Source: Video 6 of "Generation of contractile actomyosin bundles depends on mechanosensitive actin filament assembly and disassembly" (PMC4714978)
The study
The authors film actin bundles (stress fibers) in cultured human osteosarcoma (U2OS) cells and test how these are built and taken apart. They sort the bundles into three types: dorsal stress fibers (attached to a focal adhesion at one end), transverse arcs (curved bundles not directly attached to adhesions) and ventral stress fibers (attached to adhesions at both ends).

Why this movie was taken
VASP is a protein that promotes actin filament elongation and is found at focal adhesions. Here it was depleted with a pool of siRNAs, and the cells were transfected with GFP-actin (green, labels actin) one day before imaging. Single panel, one fluorescence channel, live cells on fibronectin-coated glass. One image every 15 s, 85 frames, about 21 min in total. No clock or scale bar is seen in the first and last frames, and pixel size is not stated. There is no control cell in this file; an untreated GFP-actin cell is shown in a separate movie.

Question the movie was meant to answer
In a cell depleted of VASP, which actin bundles are present, how are they arranged, and how do they change over time?

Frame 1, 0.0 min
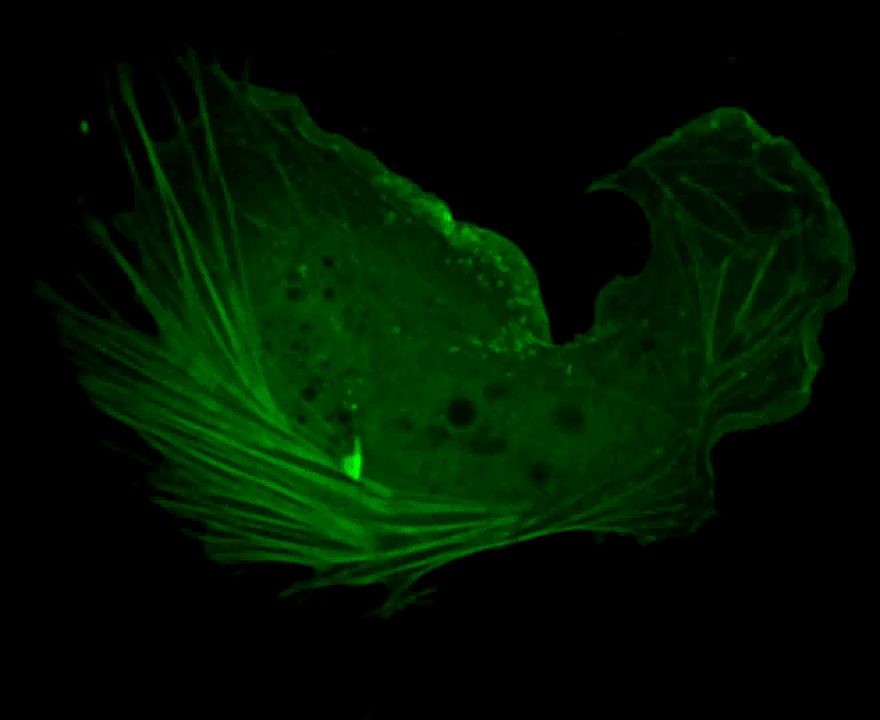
This is a single spread U2OS cell whose GFP-actin reports both assembled filaments and the unpolymerised actin pool. In migrating cells studied elsewhere, dorsal stress fibers elongate from focal adhesions, while transverse arcs condense from lamellipodial actin and myosin II and flow inward. The two join, and tension helps mature them into contractile ventral fibers anchored at both ends. VASP promotes filament elongation at adhesions and in lamellipodia, so depleting it tests whether this supply line still works.

The cell is strongly asymmetric at the start. One flank carries a dense fan of thick, near-parallel bundles that converge toward the cell body and splay into pointed tips at a scalloped margin, as expected of an edge held under tension between adhesions. Some are probably ventral fibers, but adhesions are unlabelled, so their anchorage is inferred. The opposite lobe has a thin, actin-rich rim, probably lamellipodium, and only sparse, fine bundles crossing at varied angles. Between them, the free edge bears ruffle-like actin and scattered puncta, perhaps endocytic or small actin foci. I see no clear series of arcs parallel to the protrusive edges. Whether that reflects VASP loss cannot be judged from one cell, and the bundles' dynamics remain to be seen.

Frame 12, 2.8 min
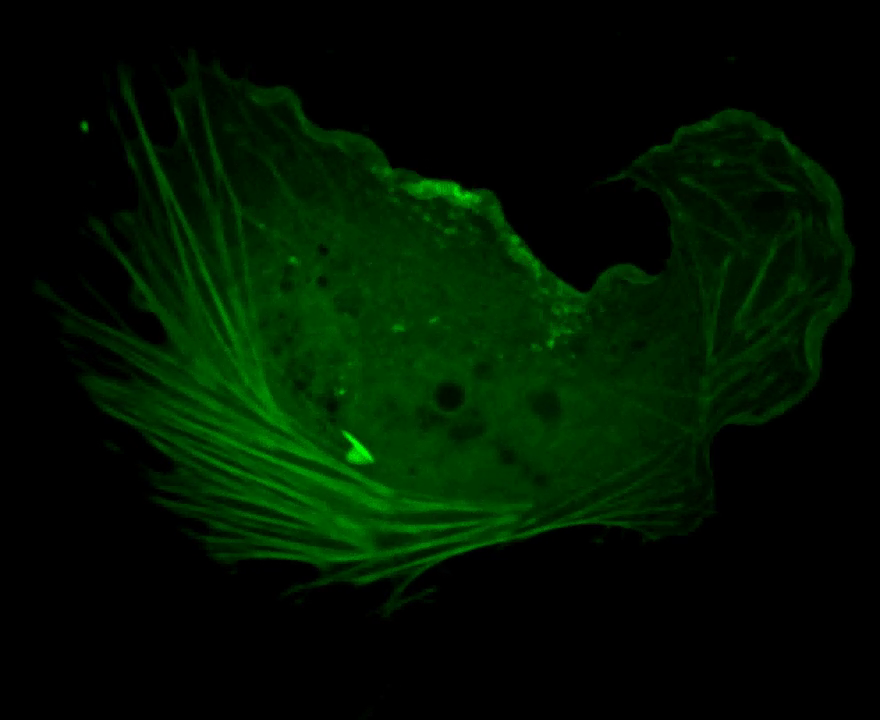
Actin assembly keeps remodelling the cell's free edge within tens of seconds, while most thick bundles barely change. Along the central edge, bright actin-rich folds flare at different sites, first on the convex shoulder by about 1 min and later farther toward the fan. Meanwhile, the margin pushes outward and the cleft beside the lobe partly fills. This probably reflects branched-actin, Arp2/3-driven ruffling, so protrusion persists here despite the siRNA; residual VASP or its relatives Mena and EVL could contribute. The puncta beneath this edge rearrange with it but do not visibly align into arcs.

The lobe's pointed inner tip withdraws to a thin strand, probably still adherent, as the adjacent concave margin recedes. In the fan, distal endpoints hold, consistent with stable anchorage under tension, although membrane between some tips draws in. The innermost bundle is the exception: from about 1.5 min a fine oblique strand from the cell interior meets it at a kink, and the bundle begins to bow toward that strand. The strand is probably pulling on it. The lobe's fine bundles largely persist.

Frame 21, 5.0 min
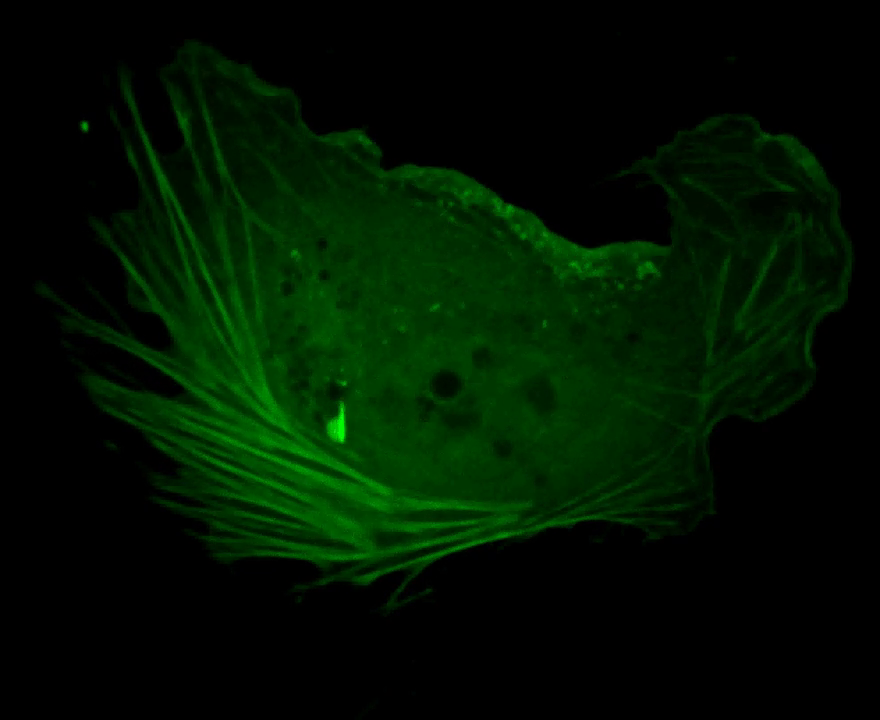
The free edge switches from local ruffling to broader, flatter advance. The bright fold on the shoulder breaks up by about 4.3 min, and the margin then smooths into a continuous actin band that fills about a quarter of the space still open in the cleft beside the lobe. The fold's fading probably reflects rapid turnover of branched actin, or its flattening. Nearer the fan, the margin instead draws back into notches, so protrusion and retraction are controlled locally.

From about 4.2 min, faint thin lines run parallel to the advancing margin, just behind the puncta. They could be nascent arcs condensing from lamellipodial actin, or merely the base of the folded edge; they must thicken and move inward to count as arcs.

The fan starts to come apart on its outer side. From about 3 min a gap opens between neighbouring bundles as membrane withdraws and fine strands between them are lost or gathered into thicker ones, while the distal tips hold. Its innermost bundle bows further toward the oblique strand. The lobe's fine bundles mostly persist, while its outer rim thins and indents. The very bright actin body beside the fan turns and shifts independently of the bundles, so it is probably a loose aggregate.

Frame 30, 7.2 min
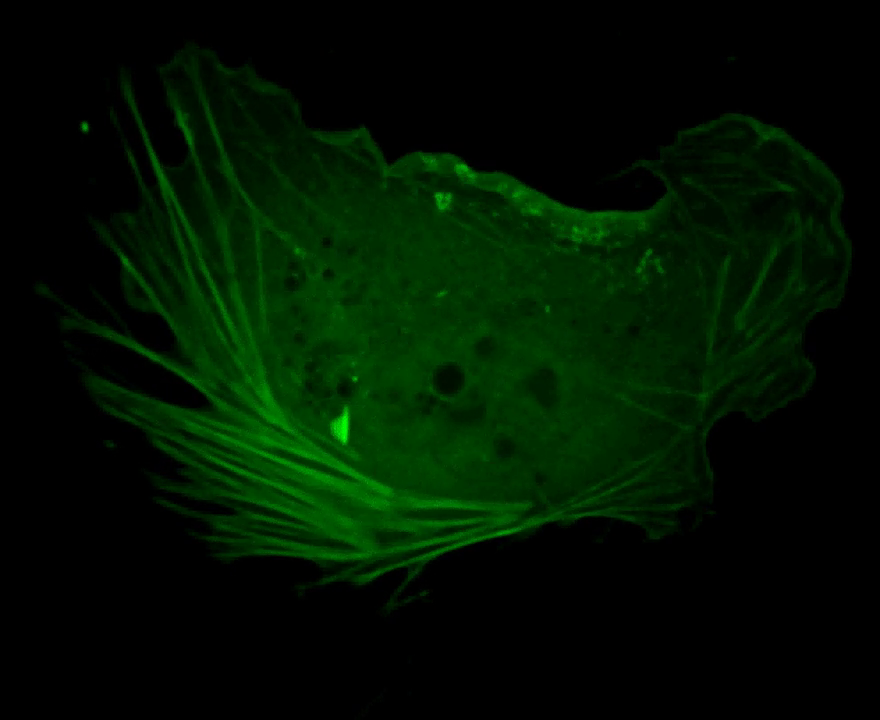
The free edge advances faster, as a continuous lamellipodium-like band, and the actin behind it starts to separate from it. The margin moves outward along the shoulder and into the cleft beside the lobe. Several faint lines parallel to it fall behind and become more distinct, although nearest the cleft they too drift slightly outward. That separation makes them less likely to be just the base of a fold and favours thin, arc-like bundles, perhaps condensed from lamellipodial filaments. They do not flow inward, so arc assembly is not yet shown.

Scattered puncta under the shoulder gather by about 5.8 min into one compact cluster; those beside the lobe are left behind as the margin advances. Local assembly flares again on the shoulder near 7 min. The notch between the shoulder and the fan side barely moves, probably pinned by an adhesion, as the neighbouring ruffle straightens into a taut point.

Established bundles are remodelled too, more slowly. The fan's gap widens and clears, leaving one long bundle isolated along its outer side. The innermost bundle's distal part now runs smoothly into the oblique strand, ending near an actin focus, while its original proximal part becomes a thin side branch. Load has probably shifted onto the strand. The lobe's fine bundles keep their arrangement.

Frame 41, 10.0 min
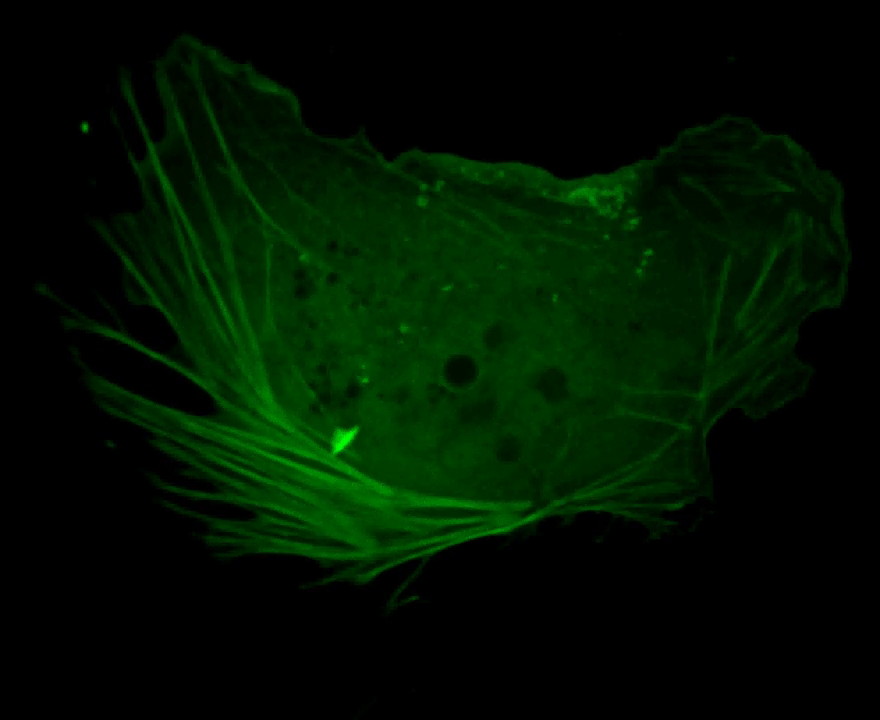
Protrusion now concentrates next to the lobe, where the advancing margin closes nearly all of the remaining cleft and reaches the lobe's thin inner strand. Overall filling slows, because the shoulder's bright patches fade and its crest stops advancing while the lobe side keeps moving. GFP-actin brightens on that side to a peak near 9 min, so the main assembly site has shifted along the edge, probably with local Rac–Arp2/3 activity. Beside the notch, the taut ruffle collapses to a small spike, consistent with retraction around a pinned point.

Behind the margin, the thin parallel bundles become longer and easier to see, and they hold roughly in place as the edge moves away. They are probably arc-like bundles, but they stay faint without clear inward flow or fusion. The compact cluster under the shoulder breaks up by about 8.2 min, and a few puncta appear nearby by 10 min, so these foci turn over within minutes.

The fan's lower part opens a second gap between bundles, leaving slender strands that resemble retraction fibers, so this flank is losing membrane as the opposite edge gains it. The rewired inner bundle stops bowing at about 9 min, as if its new linkage had reached balance. Most of the lobe's bundles remain.

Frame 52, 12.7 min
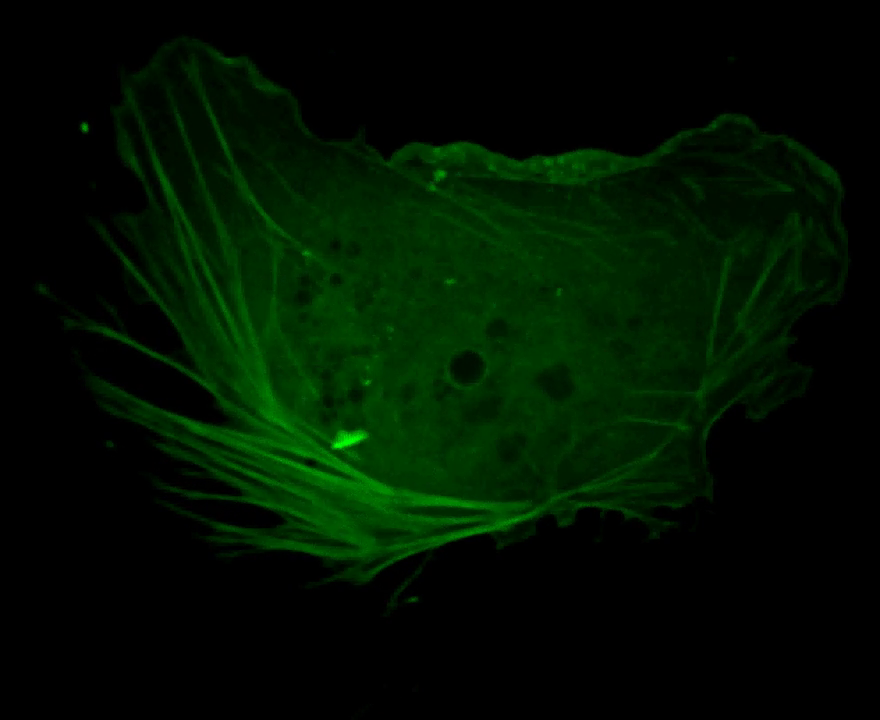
The free edge has finished filling the cleft and now joins the lobe as one advancing margin. The bright actin beside the lobe disperses from about 10.5 min, leaving a narrow band with an actin-poor zone behind it, as expected of a lamellipodial network disassembled a short distance from its growing front. A thin, straight line of actin marks the band's base from about 11.5 min, probably a new bundle forming there. The neighbouring puncta are mostly lost by 12.5 min, while new ones appear under the shoulder, confirming their rapid turnover.

Behind the band, the older thin bundles sharpen without inward flow. One now runs obliquely back to the concave margin by the notch. I called these bundles arc-like, but this one may be anchored at an adhesion there, making it a possible dorsal or ventral fiber instead.

Protrusion also resumes at the fan: membrane spreads between its uppermost bundle tips, and small scallops push out along the opposite margin. The upper bundles stay put, so the membrane probably advances around stable adhesions rather than by fiber growth. Lower in the fan the reverse happens: the second gap widens and membrane keeps withdrawing between the bundles.

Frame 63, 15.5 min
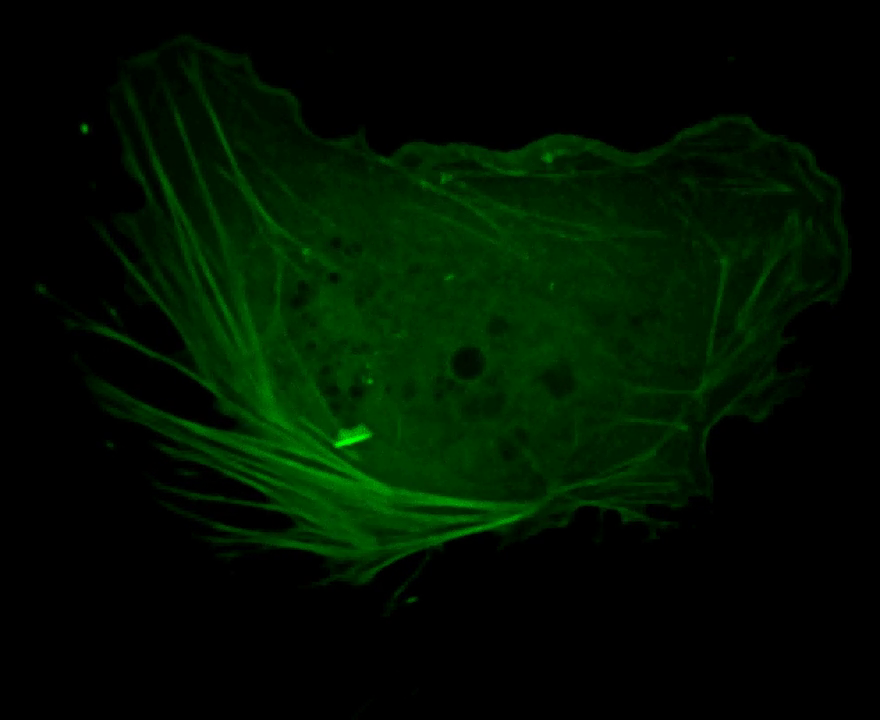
The lamellipodial band goes through another short assembly cycle, and the bundle at its base becomes distinct. Actin brightens along the shoulder's rim at about 13.2–13.8 min and fades by 14.5 min as the margin beside it dips inward. It partly recovers afterward, while the neighbouring crest toward the lobe pushes out. This is probably a local burst of branched assembly followed by retraction.

The basal bundle brightens from about 13 min, and by 15.5 min actin-poor gaps separate it from the rim. It is probably made or exposed as the network in front thins. It creeps slightly toward the margin, so it is arc-like in orientation but shows no arc-like inward flow.

The older thin bundles sharpen in place and converge near the notch, beside persistent actin foci. This strengthens the case for anchorage there, though adhesions remain unlabelled. The lower fan keeps thinning around its open gaps, while the upper bundles hold. In the lobe, one fine bundle sharpens, ending at a bright focus where a fainter strand meets it at an angle, perhaps a junction under tension.

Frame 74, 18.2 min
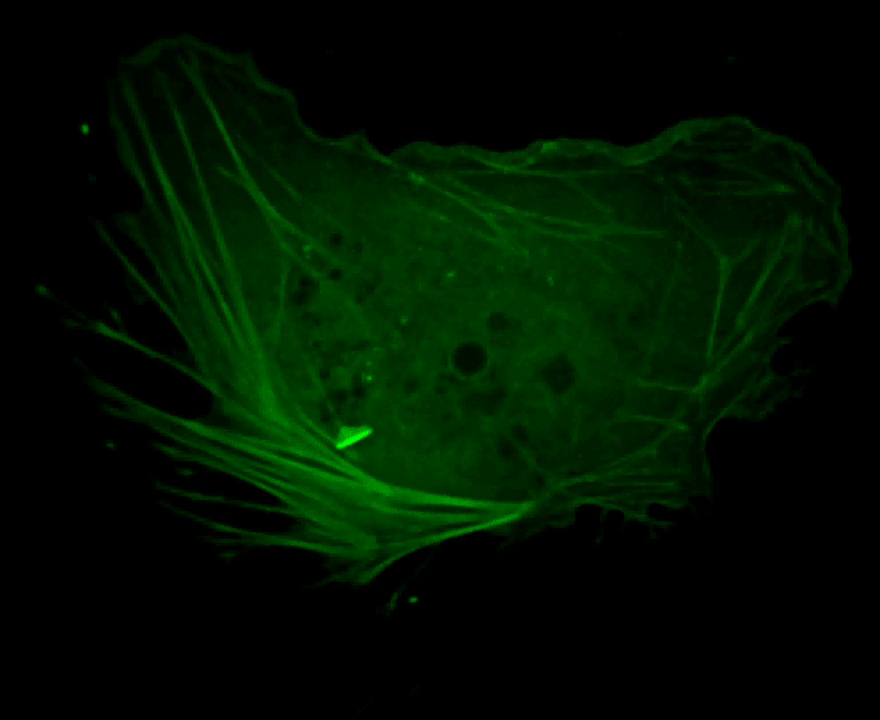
The lamellipodial rim completes another assembly-retraction cycle, while the bundle at its base outlasts it. An actin-rich fold on the rim's crest flares at about 16.0 min, briefly reaching back to that bundle, then fades by 17.8 min as the crest flattens and the margin draws back slightly. The bundle becomes longer and straighter, running from near the notch toward the lobe without moving inward. It is therefore more stable than the network in front of it and probably under tension, and anchorage near its notch end is plausible.

The older bundles converging at the notch sharpen in place, and a fine oblique strand appears between them and the basal bundle. In the lobe, the bright focus resolves into a three-armed junction, which strengthens the idea of strands pulling against one another. A faint line also emerges inward of it. These thin bundles seem to gain definition by local alignment or bundling rather than by arc flow.

In the fan, the rewired inner bundle shifts again toward the cell interior and separates into two strands past its junction. The distal lower fan loses more bundles and membrane, so this flank continues to thin while the free edge only fluctuates.

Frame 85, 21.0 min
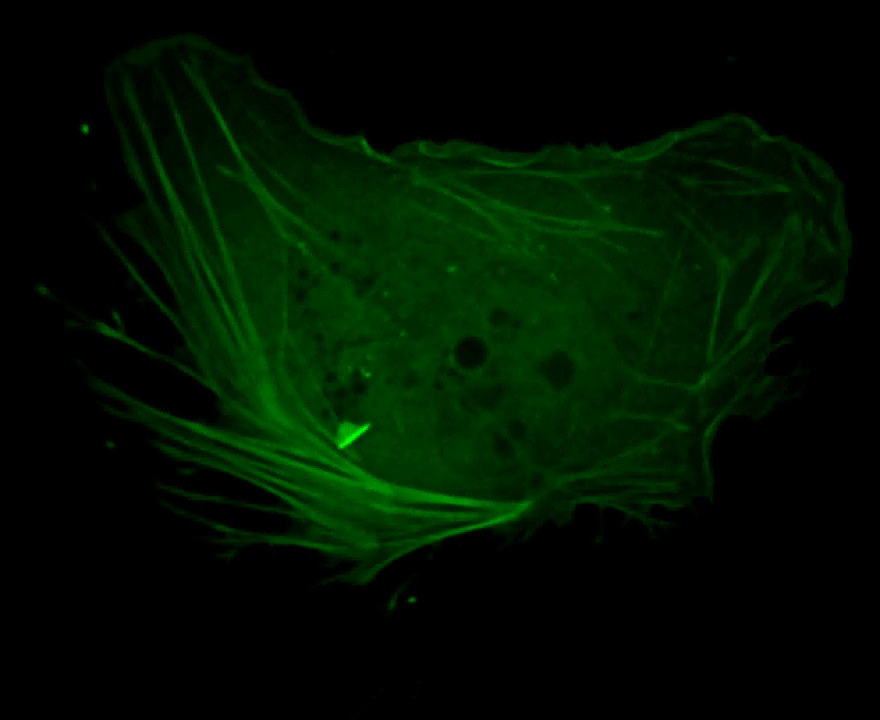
The lamellipodial rim goes through a further round of protrusion and collapse, again without carrying the basal bundle inward. Actin flares beside the notch at about 19.2–19.5 min, the rim bulges into broad scallops by 20.5 min, then its lobe side draws back into a thin, jagged edge by 21.0 min. This is probably branched actin assembling and failing locally between stiffer attachment points.

Behind it, the oblique strand now clearly links the basal bundle to a bright focus near the older bundles, suggesting the network is becoming cross-connected. The older bundles still converge at the notch although the foci there have faded, so those foci were probably not the anchors themselves. The lobe's junction persists.

Across 21 min, this cell gained definition in its thin bundles but partly dismantled its thick fan, whose distal lower part fell from about ten resolvable bundles to between five and seven. I saw no convincing arc flow or dorsal fiber elongation. One inner fan bundle was, however, drawn sideways and rewired onto an oblique strand, a fusion-like event. Linking this pattern to VASP loss requires many treated and control cells and an adhesion marker.

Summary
This VASP-siRNA-treated cell combines two actin systems that turn over at different rates. Its free edge remodels within tens of seconds, probably through branched assembly: ruffles flare by 1 min, the edge advances as a band from about 5 min, fastest at 5.5–7 min, and the cleft beside the lobe is filled by 12.7 min. The rim then alternates between assembly and collapse, and dims, until 21 min. Behind it, thin parallel bundles appear at 4–7 min, sharpen and converge near the notch, holding their positions from about 6 min except nearest the cleft, where they drift slightly outward until about 10 min. A basal bundle appears by about 11.5–12.7 min, brightens from 13 min and gains an oblique connection by 21 min; it creeps outward rather than inward.

The thick fan changes more slowly but substantially. A gap opens between its bundles from about 3 min and a second by 10 min; membrane withdraws around strands resembling retraction fibers, and the distal lower fan falls from about ten resolvable bundles to five to seven. Its innermost bundle meets an oblique strand at about 1.5 min, bows toward it until 9 min and is rewired onto it. Membrane meanwhile fills between the upper tips from about 10 to 13 min. Total spread area stays within a few percent, so the free edge's gain roughly offsets losses at the fan and lobe, without obvious whole-cell translocation.

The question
The movie answers this partly. Thick, near-parallel bundles dominate one flank throughout, probably mainly ventral fibers, but they thin from about 3 min. The lobe has sparse bundles at mixed angles, forming a three-armed junction by 18.2 min. Thin bundles along the free edge (10, 15.5 and 21 min) are arc-like in orientation, but at least some may be anchored near the notch. I saw no convincing arc flow or dorsal fiber elongation; the main bundle changes were local sharpening, cross-connection, one fusion-like rewiring in the fan and loss of lower fan bundles. U2OS leading edges typically carry dorsal fibers and arcs roughly perpendicular to each other (PMC3718327), and in the study's single untreated-cell movie arcs move inward over a comparable 21 min. The lack of such flow here is therefore a real contrast between two cells. Without adhesion labelling, fiber classes remain provisional, and one cell per condition without a knockdown readout cannot attribute the pattern to VASP loss.

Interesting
1. The fan's inner bundle and the strand that meets it redistribute into a new line, while the bundle's original proximal part becomes a thin side branch by 7–10 min. This may be tension rerouting through a junction, as when arcs load dorsal fibers. Confidence in the movement is high, in the mechanism low. Myosin II and zyxin imaging, or cutting the strand with a laser, would test it.

2. The rim brightens around 13.2–13.8, 16.0 and 19.2–19.5 min, but at different places and without a shared period along the edge, so these look like local bursts rather than a cycle. Puncta behind the edge likewise gather and disperse within minutes, mostly disappearing beside the lobe by 12.5 min; they could be endocytic actin, macropinocytic structures or adhesion-associated foci. Longer kymographs from many cells, with clathrin, dextran-uptake and paxillin imaging, would help.

3. The very bright body beside the fan turns and changes profile, from a spire at 0 min to a bar-like shape by about 11 min. It may be an ordered actin aggregate promoted by GFP-actin expression, or a compact body viewed from changing angles. Confidence in its composition is low. Photobleaching, phalloidin with cofilin staining, and low-expression or LifeAct controls would help.

